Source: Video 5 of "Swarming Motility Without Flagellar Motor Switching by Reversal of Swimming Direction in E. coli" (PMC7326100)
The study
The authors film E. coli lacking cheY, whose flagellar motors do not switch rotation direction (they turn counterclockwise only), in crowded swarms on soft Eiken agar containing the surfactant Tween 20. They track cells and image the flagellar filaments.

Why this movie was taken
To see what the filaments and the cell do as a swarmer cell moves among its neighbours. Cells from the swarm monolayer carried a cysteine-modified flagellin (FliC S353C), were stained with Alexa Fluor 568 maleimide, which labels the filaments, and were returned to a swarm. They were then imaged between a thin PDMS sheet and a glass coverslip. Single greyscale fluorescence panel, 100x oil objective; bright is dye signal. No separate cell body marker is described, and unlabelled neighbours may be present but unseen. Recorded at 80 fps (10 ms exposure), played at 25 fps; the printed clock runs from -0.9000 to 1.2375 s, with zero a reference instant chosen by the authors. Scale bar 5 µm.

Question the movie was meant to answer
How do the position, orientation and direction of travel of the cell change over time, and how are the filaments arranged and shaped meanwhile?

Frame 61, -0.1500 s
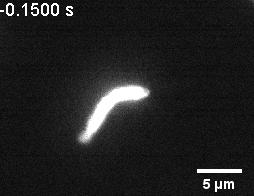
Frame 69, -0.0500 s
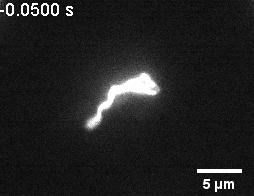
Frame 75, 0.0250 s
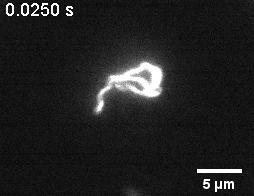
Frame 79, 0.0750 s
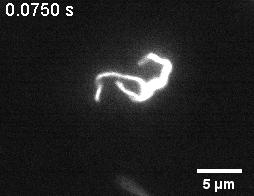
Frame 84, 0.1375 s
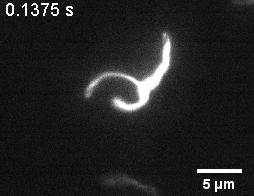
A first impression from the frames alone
A cell without CheY nearly reverses by moving its filaments to new sides of the body, with no resolved change of helical form. Seen: one trailing bundle breaks up and travel stops for roughly 0.4 s. Filaments then gather in a projection ahead of the former front, and later behind a notched pole, which leads a path about 150° from the first. Resolved waves stay near 2 to 2.5 µm, compatible with normal form. Established: reorientation in E. coli is usually attributed to clockwise switching, which this strain should lack. Inference: counterclockwise-only motors, flexible hooks and filament relocation may be enough to reverse travel. Handedness and rotation direction are not visible.

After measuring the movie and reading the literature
Cell turns back by re-gathering its filaments elsewhere
In one movie, a swarming E. coli cell whose motors should not change rotation direction stalls, spreads its flagella, gathers them again and swims off on a new course; this is the very event the source paper presents, although the measured turn is about 75 to 110 degrees and not 150.

This is one event in one cell, and it is the event the movie was published to show. Rotation sense, filament handedness and the cell poles cannot be seen, so the cause is untested here and rests on the cheY deletion and the authors' account.

What is seen: the cell travels to the upper right at about 12 um/s with one trailing bundle. Near clock zero the bundle opens. For about 0.25 s the fluorescence moves at only about 5 um/s while filaments project left, up and down. They collapse to one side, re-bundle by about 0.55-0.6 s, and the cell leaves to the upper left at 14-16 um/s.

Two parts of the first reader's account need correction. The angle: centroid headings of 38-46 degrees before and 114-120 directly after give a turn of about 75-80 degrees, rising to 103-111 as the path curves. The form: in one filament, 12 of 14 frames with waves give 1.96-2.6 um, compatible with normal form. Yet in 5 of 5 frames from 80 to 84 that filament is a smooth arc. Simulation places it between a helix blurred by rotation and an unwound filament, and frame 96, visibly wavy, scores like the arc. Blur is likelier, but 'no change of form' is not shown.

Spreading and re-gathering on a new course occur in 3 of 3 filament movies opened (S5, S4, S7), all selected by the authors; bodies reorient or back up in 2 of 2 body movies (S1, S3).

Evidence against the favoured reading: one projection swings clockwise and another counterclockwise about the bright core, unlike the paper's clockwise rolling; and a dim neighbour moves left at a rate similar to the departing cell. Uniform flow is unlikely, because earlier the two moved oppositely and the cell also climbs along its own axis, but carriage is not excluded.

The source paper reports the phenomenon in its title, text and Fig. 3, made from this movie, with the mechanism in Fig. 6 and angles in Fig. S11. The nearest other paper opened, PMC5703839, shows filaments flipped across the cell, but in 84 of 86 escapes after a counterclockwise-to-clockwise switch.

What is left is small: a five-frame smooth arc and the two swing directions. Neither is strong enough to be a finding. The item is already explained by its source and is scored low.

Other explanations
1. Clockwise switching with semicoiled or curly filaments, about 5%. For: smooth arc in frames 80-84, hidden handedness and rotation. Against: cheY deletion; no short wave (about 1 um) resolved; waves of about 2-2.6 um afterwards.
2. Passive carriage by flow or a neighbour, about 12%. For: unlabelled neighbours cannot be seen; between frames 111 and 135 the dim neighbour's visible part moves about 27 px left while the cell's centroid moves about 24 px left between 112 and 136. Against: at frames 81-99 the neighbour moves about 34 px left while the cell's centroid moves right; after re-bundling the cell also moves up about 33 px (112-136) along its own axis, the neighbour only about 5 px (111-135). The neighbour is cut by the frame edge and may itself be swimming.
3. Transient straightening of one filament under load, without motor reversal (a modifier of the best explanation, not exclusive of it), about 18%. For: waves vanish with local width unchanged; integrated intensity per length 78-93 against 94-102 (simulated unwound/helical ratio about 0.84-0.95). Against: blur of a helix of about 0.16 um radius reproduces most numbers; frame 96 is wavy yet scores like the arc; the arc tip looks defocused; thick smooth arcs recur at 140-148.
4. Centroid artefact: the fast 98-112 displacement includes moving filaments and is not body speed. Probably true in part.

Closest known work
Nearest: PMC7326100 (opened), the same movie, event and interpretation. Nothing of the main claim is left as new; what differs is that normal form throughout and clockwise rolling of all filaments are stated there and were not verified here.
PMC5703839 (opened, passages): filaments of Salmonella, and of E. coli HCB1737, flip across the cell when it escapes from agar or reverses in liquid crystal; same kind of relocation, but 84 of 86 escapes in agar followed a CCW-to-CW switch, with curly or semicoiled filaments after it.
PMC11853445 (review, opened, passages): nothing closer in the passages returned.
PMC7522084 (abstract opening only): forward-backward E. coli with about 150 deg turns, but right-handed filaments.
PMC6048115 (abstract opening only): hook bending instability in peritrichous swimming, not reversal.
Turner et al. 2010 and Wu et al. 2011 are known here only through the source paper's citations.

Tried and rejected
Duplicate or spliced frames: none. A turn of about 150 deg: not reproduced by centroid. Blur against straightening of the arc: simulated blur and unwound filaments separate for helix radii of 0.2 um and above but barely at 0.12 um, and the data lie between, so no verdict. Wave-phase tracking for rotation direction was not attempted: 2-3 periods per trace at 80 fps. Handedness cannot be read from one widefield plane. Uniform clockwise rolling: not seen in tip angles about the bright core, though moving bases make this test weak. Searches for force-driven shape change and for stuck-cell rolling returned nothing closer.

